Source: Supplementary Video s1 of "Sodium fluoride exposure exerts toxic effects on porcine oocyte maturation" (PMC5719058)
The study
The authors mature pig oocytes in culture with or without NaF and examine meiosis, the spindle and chromosomes, mitochondria, DNA damage and later embryo development.

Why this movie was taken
It is the untreated control of a pair; video s2 is the NaF-treated oocyte. The identification rests on the caption and file order, as no label is visible in the two frames seen. Oocytes were injected at the germinal vesicle stage with cRNA for H2B–mCherry, a histone marker that shows chromatin in red. The grey image appears to be transmitted light. It is a single panel centred on one oocyte, with parts of neighbours at the edges. The methods state one image every 15 min for 24 h on an inverted microscope in an incubator at 38.5 °C; the culture period ended at 40 h. The file has 76 frames; no clock or scale bar is seen, and the start time is not given. The last frame has a white background, for a reason not stated.

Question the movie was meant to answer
How does the chromatin of an untreated pig oocyte behave during maturation in culture, and what meiotic stage does the oocyte reach by the end?

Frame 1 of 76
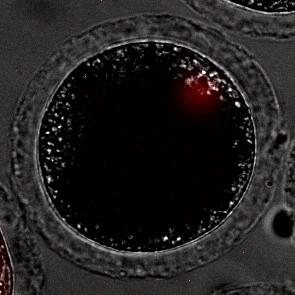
This is a fully grown pig oocyte, stripped of most of its cumulus cells and enclosed by the zona pellucida, the thick glycoprotein coat around it. Its cytoplasm is so opaque that only granules near the edge show, as expected of pig oocytes, whose abundant lipid droplets block and scatter light. Such oocytes wait in prophase I with their chromatin inside a large nucleus, the germinal vesicle. In maturation generally, rising CDK1–cyclin B activity breaks down that nucleus, chromosomes condense and a spindle aligns them near the cortex. Homologues then separate, one set leaves in a small first polar body, and the egg arrests at metaphase II. H2B–mCherry lets the movie test whether this untreated oocyte completes that sequence.

At present the oocyte shows no sign of having divided: it fits closely inside its zona, with no polar body in view. H2B–mCherry marks one off-centre, diffuse patch just beneath the cortex, roughly a fifth of the cell's diameter. That size would suit an intact germinal vesicle, with histone spread through the nucleus, so the oocyte is probably still in prophase I. Condensed chromosomes blurred by defocus and lipid could look similar, however, and no nuclear envelope is resolved, so early prometaphase remains possible.

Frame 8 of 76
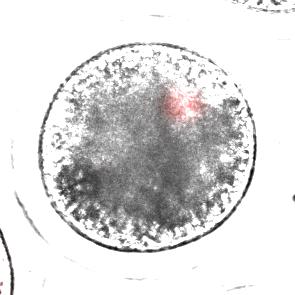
The oocyte has not divided, but its chromatin has moved inward. The H2B–mCherry patch shifts gradually, in one direction, by almost a tenth of the cell's diameter while the oocyte's outline stays put. At the stated frame interval this took about 1 h 45 min, slow enough for cytoskeletal repositioning. In mouse prophase oocytes, actin-driven movement centres an off-centre nucleus, so a germinal vesicle may be moving similarly here. Chromosomes freed by nuclear breakdown, or a slow roll of the oocyte inside its zona, could also explain the shift.

The patch remains single, with no lasting shrinkage or sharpening that would show condensation or a metaphase plate, and no polar body has appeared. Its lobed look now probably comes from much brighter transmitted light washing out the signal over clear granules; the paler cytoplasm has the same cause. Prophase I remains the likelier stage, with early prometaphase still possible.

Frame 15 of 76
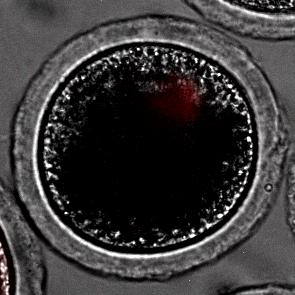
The oocyte is still undivided, but its nucleus may be starting to come apart. Early in this interval H2B–mCherry filled a smooth, round disc about a fifth of the cell's diameter, which favours an intact germinal vesicle and confirms that the earlier lobed look was washout. Over roughly the last half hour the patch has become broader, more angular and dimmer, with a soft extension into the neighbouring cytoplasm. Germinal vesicle breakdown could produce this: as CDK1 dismantles the lamina and envelope, unbound histone would leak out and the nucleus would lose its round outline.

The evidence is weak, because the transmitted light darkened at the same time, making faint signal around the patch easier to see, and defocus could also blur it. No condensed chromosomes stand out.

The inward movement has not continued; the patch now wanders only slightly, so it has not reached the centre. The oocyte still fills its zona closely, with no polar body, so it has not completed meiosis I.

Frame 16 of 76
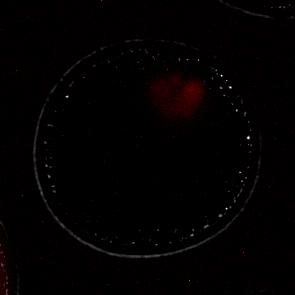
The oocyte probably has not advanced visibly in these 15 minutes, and the case for germinal vesicle breakdown is no stronger. H2B–mCherry still marks a single patch in the same place, about a quarter of the cell's diameter across. It has not spread further into the cytoplasm or gathered into compact chromosomes, and the soft extension seen last time is not distinct now.

The patch is lobed, with a notch facing the cortex and its strongest signal on one side. Because the transmitted light has almost vanished, washout alone cannot explain lobes here, as I had suggested for the earlier ones. Lipid droplets above the nucleus may be shading parts of it; chromatin beginning to clump unevenly, or a nucleus losing its round shape, would look similar. Late prophase I and early prometaphase both remain possible.

The oocyte's outline is unchanged and no polar body is visible, so nothing indicates that meiosis I has finished.

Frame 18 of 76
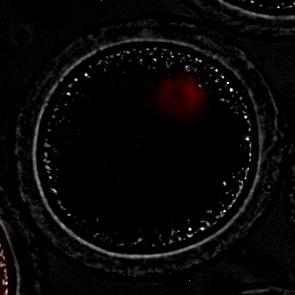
The oocyte shows no definite meiotic step in these 30 minutes, and its chromatin still occupies the same region, about a quarter of the cell's diameter across. The notch in the H2B–mCherry patch had largely filled 15 minutes later, and the outline is now different again: angular, slightly dimmer, and strongest toward the cortex. Lobes this short-lived argue against stable chromatin clumps. Shifting lipid droplets, slight refocusing or slow turning of the nucleus are likelier causes, although a deforming nucleus remains possible. The histone has neither spread through the cytoplasm nor gathered into a compact plate, so late prophase I and early prometaphase both still fit.

Stronger transmitted light reveals the zona pellucida as a band outside the bright ring, nearly a tenth of the oocyte's diameter thick. The granular cytoplasm still follows that ring all round, separated only by a thin clear rim, and no polar body lies there, so there is no sign that meiosis I has finished.

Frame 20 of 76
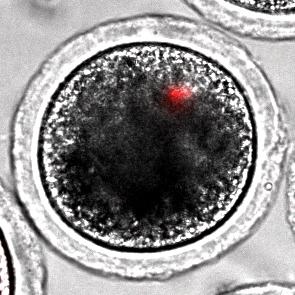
The oocyte's chromatin gathers into a tight cluster, the best sign so far that it is leaving prophase I. Over 30 minutes H2B–mCherry goes from a dim patch about a quarter of the cell's diameter wide to a brighter core roughly half that width, with a softer halo on its inner side. Most of the narrowing had happened within 15 minutes, under very weak transmitted light, so washout by the now bright background cannot be the whole cause. Most of the histone signal is kept, so the chromatin is being brought together rather than lost.

Germinal vesicle breakdown would fit. In other pig oocytes, actin cables growing in the disassembling nucleus sweep the chromosomes centripetally into one cluster within about half an hour of breakdown, before any spindle forms (PMC10014578). Actin and the envelope are unlabelled here, so that cause is inferred. The halo could be unbound histone or out-of-focus chromatin.

A strand that briefly reached toward the cortex is gone; it may have been chromatin joining the cluster late, or signal passing between lipid droplets. Sharper focus could also shrink the patch, so early prometaphase I is now favoured but needs this compaction to persist. The chromatin has barely moved, and no polar body is visible.

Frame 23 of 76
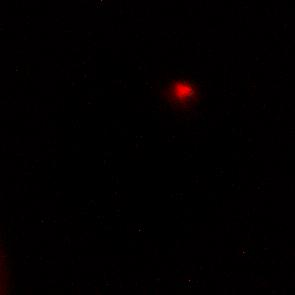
The oocyte's chromatin stays gathered for another 45 minutes, so chromosome clustering after germinal vesicle breakdown is now the best reading, and the cell is probably in early prometaphase I. The H2B–mCherry core remains compact, narrowing slightly to just under a tenth of the oocyte's diameter. It stays small even now that the transmitted light is gone and can no longer wash out faint signal, and the soft halo around it is narrower than the earlier quarter-diameter patch. In other pig oocytes the cluster holds until a microtubule aster appears inside it, about 1.6 h after nuclear breakdown (PMC10014578), so a spindle need not exist yet. Holding the chromosomes together would keep them within reach of the microtubules that form later. The core is a blunt clump rather than a clear plate, so metaphase I alignment is not shown.

The chromatin has also edged toward the cortex by about 3% of the cell's diameter. That could be the start of directed movement, but chromosome rearrangement or slow rolling of the oocyte could do the same. No polar body was visible 15 minutes ago; the cell outline cannot be checked now, but the single chromatin mass shows no separation of homologues.

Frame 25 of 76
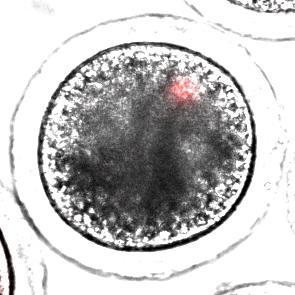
The oocyte probably remains in prometaphase I for these 30 minutes, with its chromosomes still close together. The H2B–mCherry core stays compact and in place for the first 15 minutes. It then looks mottled and wider, about 14% of the cell's diameter, just as very bright transmitted light shines through the lipid granules over it. That light explains the mottling, but it should erase the faint edges of a patch rather than widen it, so the cluster may be starting to loosen, as it would when microtubules begin to grow inside it. One bright image cannot settle this. The slight shift toward the cortex has not continued, which weakens the case for directed migration so far. The chromatin remains nearly one-fifth of a cell diameter from the nearest cortex, closer to it than to the cell centre.

The stronger light also reveals deeper cytoplasm, where no round, clear nucleus surrounds the chromatin. That fits germinal vesicle breakdown, though lipid commonly hides the nucleus in pig oocytes. The cell outline is smooth and unindented, with no polar body, and the chromatin forms one mass, so homologue separation is not evident.

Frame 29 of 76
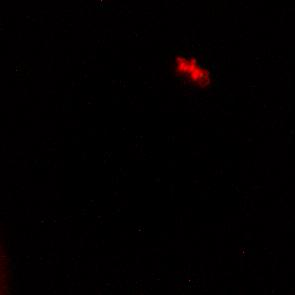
The oocyte's chromosomes leave their tight cluster, move to the cortex and spread into a bar, so meiosis I is probably passing from prometaphase toward metaphase. The cluster is already open and knobbly within the first 15 minutes, under weak light that cannot have washed it out. In other pig oocytes, a cluster is replaced by a growing microtubule aster and then a bipolar spindle (PMC10014578); the timing here, about two hours after the chromatin gathered, would suit that, although microtubules are unlabelled.

Over the hour the H2B–mCherry mass travels steadily outward by about 11% of the cell's diameter, more than halving its distance from the nearest cortex. The cell outline stays put and the granules at its rim do not turn with the chromatin, so rolling of the oocyte is unlikely, and this revives the directed migration I had doubted. In mouse oocytes, actin carries the meiotic spindle to the cortex; a similar force may act here.

The bar is now about a sixth of the cell's diameter long and lies nearly parallel to the cortex. A forming metaphase plate seen edge-on would look like this, with the spindle presumably pointing at the cortex. Its projections suggest incomplete alignment, although clearer peripheral cytoplasm may also sharpen the view. The chromatin remains one mass, so homologue separation is not evident; no polar body was visible 15 minutes ago, when the outline could last be checked.

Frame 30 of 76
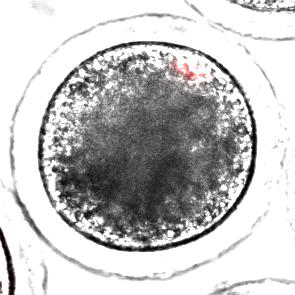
The oocyte is still in meiosis I, with its chromosomes held beneath the cortex. The chromatin has kept its place, about a tenth of a diameter from the cortex, so its outward movement has not visibly continued in these 15 minutes. If a spindle surrounds it, that spindle has reached the position from which a small polar body could be cut off.

The cytoplasm around the chromatin now looks pale and poor in granules, as would be expected if a spindle excluded large organelles. However, this side of the cell has been the brightest since before the chromosomes arrived, and half an hour ago, under weaker light, droplets were as dense here as elsewhere at the rim. The pallor is therefore better explained by bright light washing droplets out than by clearing.

H2B–mCherry shows only as broken strands along the earlier bar, because the same light hides most of it; this is not evidence of fragmentation or homologue separation. The cortex over the chromatin is smooth, with no bulge or polar body, so late prometaphase or metaphase I remains most likely.

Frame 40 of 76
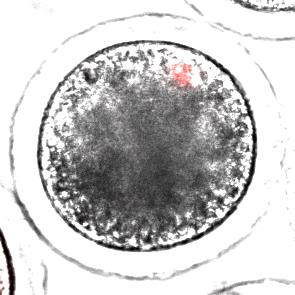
The oocyte remains in meiosis I after another two and a half hours, its chromosomes apparently still on a spindle beneath the cortex. During the first hour the chromatin still shows as a broken bar nearly parallel to the surface. It now looks like a rounder clump, about 12% of the cell's diameter across, but bright transmitted light hides more than half of the histone signal seen in darkness at the start of this wait. The apparent rounding is therefore not good evidence that the plate has turned or loosened. H2B–mCherry broke into separated pieces midway, when still brighter light hid most of it, but a single mass followed, so this was not lasting homologue separation.

The mass has also shifted by about 3% of the cell's diameter, along the cortex and slightly inward, so migration has not continued outward. Peripheral granules look coarser and more clustered, while pale areas deeper inside change place, suggesting slow organelle redistribution, although focus may contribute. The cortex stays smooth, with no polar body. Metaphase I, or late prometaphase, still fits best, and a wait of this length is plausible in slowly maturing pig oocytes.

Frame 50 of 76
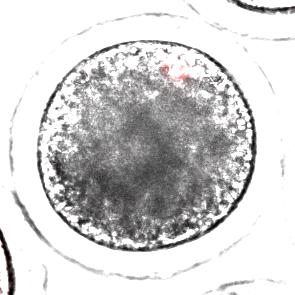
The oocyte is still held in meiosis I after a further two and a half hours, with its chromosomes probably lined up on a spindle beneath the cortex. Midway, under weaker light, H2B–mCherry shows one bar, about 15% of the cell's diameter long and nearly parallel to the surface, as expected of a metaphase I plate seen edge-on. It keeps this shape and orientation for about an hour, so the rounder clump seen before was probably mostly washout.

The chromatin keeps its distance from the cortex, about a tenth of a diameter, so the spindle appears to be parked rather than migrating. Parking there with its long axis presumably toward the surface would prepare a very unequal division. Under the weaker light, lipid droplets line the cortex over the bar as densely as elsewhere, so no organelle-free zone is evident at this resolution.

The signal now looks like separate pieces, but very bright transmitted light hides much of it, as before. Early anaphase cannot be excluded, yet the cortex neither bulges nor constricts and no polar body is visible.

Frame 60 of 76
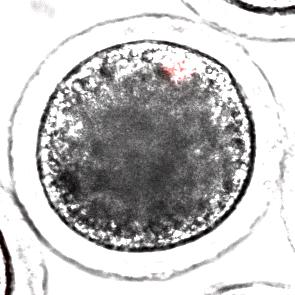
The oocyte remains in meiosis I for most of these two and a half hours, but its surface may now be starting to change shape. Under weaker light midway, H2B–mCherry marks one knobbly mass at the same distance from the cortex, so the pieces in the previous frame were washout rather than early anaphase. A parked metaphase I spindle still fits best.

In about the last half hour, the once evenly round cortex has become slightly angular, with a low shoulder beside the chromatin and flatter stretches on either side. The change is only about 1% of the cell's diameter. Changing actomyosin tension as the oocyte prepares to extrude a polar body could do this, as could a small tilt or fixed pressure from outside. Faint specks of histone signal reach toward the cortex, but bright light again breaks up the mass, so separating homologues are not shown. No furrow or polar body is visible.

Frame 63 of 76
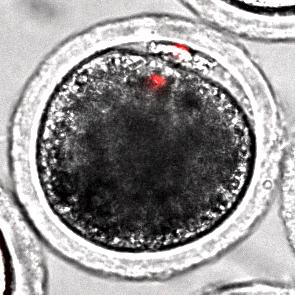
The oocyte completes anaphase I and pushes out its first polar body within these 45 minutes, ending its long wait at metaphase I. Within the first 15 minutes H2B–mCherry splits into two sets: a thin strip against the cortex and a larger mass that moves inward. By the next image a small body bulges out around the outer set. The sets end nearly a fifth of the cell's diameter apart, and the inner one is a compact clump. In other oocytes, APC/C-driven loss of securin and cyclin B frees separase to cut cohesin on chromosome arms, while an actomyosin ring pinches off the cortex; neither is labelled here.

The polar body is flattened beneath the zona, and the oocyte surface recedes beside it, opening perivitelline space. A dark boundary now separates them, though final abscission is not resolved. The angular cortex noted earlier was therefore probably a prelude to extrusion, and its histone specks may have been early anaphase. A metaphase II plate is not yet evident.

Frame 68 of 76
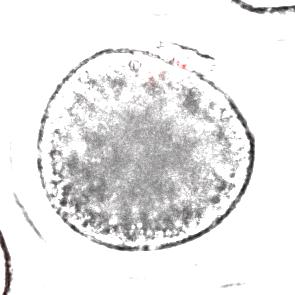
The oocyte keeps its first polar body over this hour and a quarter, and both chromosome sets stay condensed, so the division looks completed rather than a temporary bulge. Under very weak light, up to 15 minutes before this frame, H2B–mCherry shows two compact clumps, each under a tenth of the oocyte's diameter across and carrying similar amounts of signal. That is what an even separation of homologues should leave. A continuous dark boundary marks the oocyte's own flattened surface beneath the polar body, although a thin midbody connection would not be resolved. Refractile granules lie beside the polar body's chromatin, so it probably took some organelles with it.

The set inside the oocyte moves by about 7% of the cell's diameter, sideways from the polar body and slightly toward the surface, and it does not spread or form a nucleus. In oocytes generally, CDK1 activity rises again after anaphase I, so chromosomes skip interphase and assemble directly on a second spindle; a new spindle taking its place near the cortex would suit this movement. The clump shows no clear plate.

The polar body's chromatin also shifts, from against the zona to the middle of the polar body. Because this is plain in the dark images, it is a real movement rather than washout. The broken signal now is only bright light hiding both sets.

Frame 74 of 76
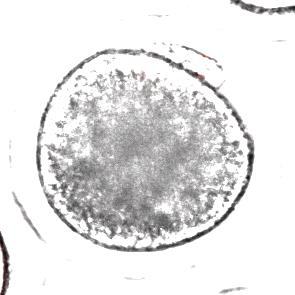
The oocyte appears to have settled after its first meiotic division. For nearly three hours it has kept its polar body without starting another division, as expected if it is entering or holding at metaphase II. In vertebrate eggs generally, Emi2 blocks APC/C so that cyclin B and cohesin persist until fertilisation. Only faint, broken pieces of H2B–mCherry remain visible inside the oocyte, close to where the compact clump was last clear, because bright light hides the rest. A metaphase II plate is therefore likely but not shown, and no pronucleus is evident either.

The polar body creeps along the oocyte surface by about 4% of the cell's diameter while the oocyte outline stays put, so it is probably loose enough to slide. Its chromatin formed a broader cluster under briefly weaker light, between the polar body's two borders. It now shows only over those dark borders, which are the places where bright light spares the signal, so the two traces do not mean that the polar body's chromatin has divided.

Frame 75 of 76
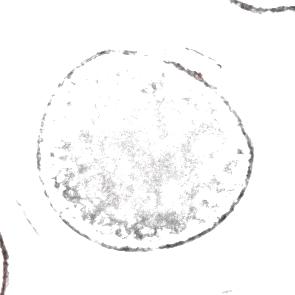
The oocyte shows no new meiotic step in these 15 minutes and still appears to be resting after its first division. Its outline keeps the same size and shape, and the polar body stays in place beneath the zona, with H2B–mCherry still marking the border between the two cells. The polar body's slow slide has therefore not visibly continued.

The cytoplasm has probably not lost its granules. Much stronger transmitted light washes out most of them, along with stretches of the oocyte border, while an unchanged outline argues against lysis or shrinkage. The granules that remain visible are mostly opposite the polar body, but the side near the polar body has let through the most light from the beginning, so this does not show that organelles are unevenly placed.

Histone signal inside the oocyte can no longer be made out, so its absence says nothing about chromatin loss or decondensation. Metaphase II arrest remains likely from the retained polar body and the lack of another division, but a metaphase II plate is still unconfirmed.

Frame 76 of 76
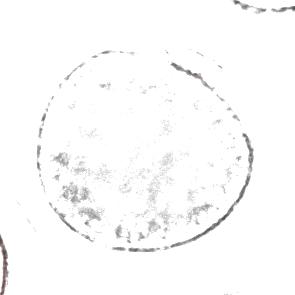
The oocyte ends the movie without a further meiotic step, resting after its first division. Its flattened surface still borders the polar body in the same place, and its rounded outline has not changed, so neither a second division nor lysis is evident. The cytoplasmic granules break into fewer, separate clusters because transmitted light washes out still more of them; organelle redistribution cannot be judged from this. H2B–mCherry is barely detectable at the polar body border and not visible inside the oocyte, which says nothing about chromatin loss.

Over nearly 19 hours, this untreated oocyte probably condensed its chromatin at about 4–5 hours, carried it to the cortex by about 7 hours, then waited some 8 hours before anaphase I and polar body extrusion at about 15–15.5 hours. The polar body has persisted for more than three hours since. Metaphase II arrest is therefore the likely endpoint, inferred from normal meiosis rather than from a visible metaphase II plate.

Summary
The oocyte gathers its chromosomes, carries them to the cortex and only then divides, so the first polar body takes one chromosome set but little cytoplasm. At the stated 15 min interval the movie spans 18 h 45 min; sampling over the full 24 h would stretch these times. H2B–mCherry first fills a diffuse off-centre patch, probably the germinal vesicle of prophase I, which shifts inward by 1 h 45 min. Between about 4 h 15 min and 4 h 45 min the chromatin collapses into a tight core, fitting germinal vesicle breakdown and the actin-driven chromosome clustering known in pig oocytes (PMC10014578). The core holds for about an hour, then opens and moves outward by about 11% of the cell's diameter between 6 and 7 h, becoming a bar nearly parallel to the cortex, a probable metaphase I plate. It stays near the cortex for almost 8 h. Between 14 h 45 min and 15 h 30 min it separates into two sets and a polar body forms around the outer one. In other oocytes APC/C and separase drive this step; neither is labelled. Both sets are still compact, with similar amounts of histone, an hour later. The polar body persists to the end without another division.

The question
The movie answers most of this. The untreated oocyte gathers its chromatin (frames 18–20), holds it as a cluster (20–24), opens the cluster while moving it to the cortex (25–29), keeps it there in a probable metaphase I (30–60), then separates two sets and extrudes a first polar body (61–63). Anaphase I and polar body formation are clear; germinal vesicle breakdown is inferred because no envelope is resolved. After extrusion the oocyte's own set is a compact clump, not a nucleus, in the weakly lit frames 64, 66 and 67, and the polar body remains through frame 76. Metaphase II is therefore the likely endpoint, and the authors' caption says this oocyte reached it at 40 h. No metaphase II plate is resolved, because bright transmitted light hides the inner chromatin in the last frames. This is one oocyte and alone shows nothing about NaF.

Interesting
1. The chromatin moves inward before it gathers and outward afterwards. Separate machinery may position the nucleus and then the spindle. I am fairly confident of the outward movement, because granules at the rim did not turn with it, and less so of the inward one, since the oocyte could have rolled. Three-dimensional imaging of lamin, actin and microtubules, with acute actin or microtubule inhibition, would test this.

2. The chromatin collapses to a core within about half an hour, stays tight for about an hour and then opens. In other pig oocytes clustering keeps chromosomes within reach until a spindle forms, about 1.6 h after nuclear breakdown (PMC10014578), close to the interval here. Confidence in the sequence is good, in its cause moderate, because neither actin nor tubulin is labelled. Imaging both with H2B, and blocking actin just before breakdown, would show whether the opening marks the start of the spindle.

3. The cortex becomes angular beside the chromatin within about half an hour before visible division. Local actomyosin tension may change before extrusion. Confidence is low: the change is only about 1% of the diameter in one cell, and tilt or early anaphase could explain it. Faster imaging of myosin II and chromatin, with tension measurements, would establish the order.

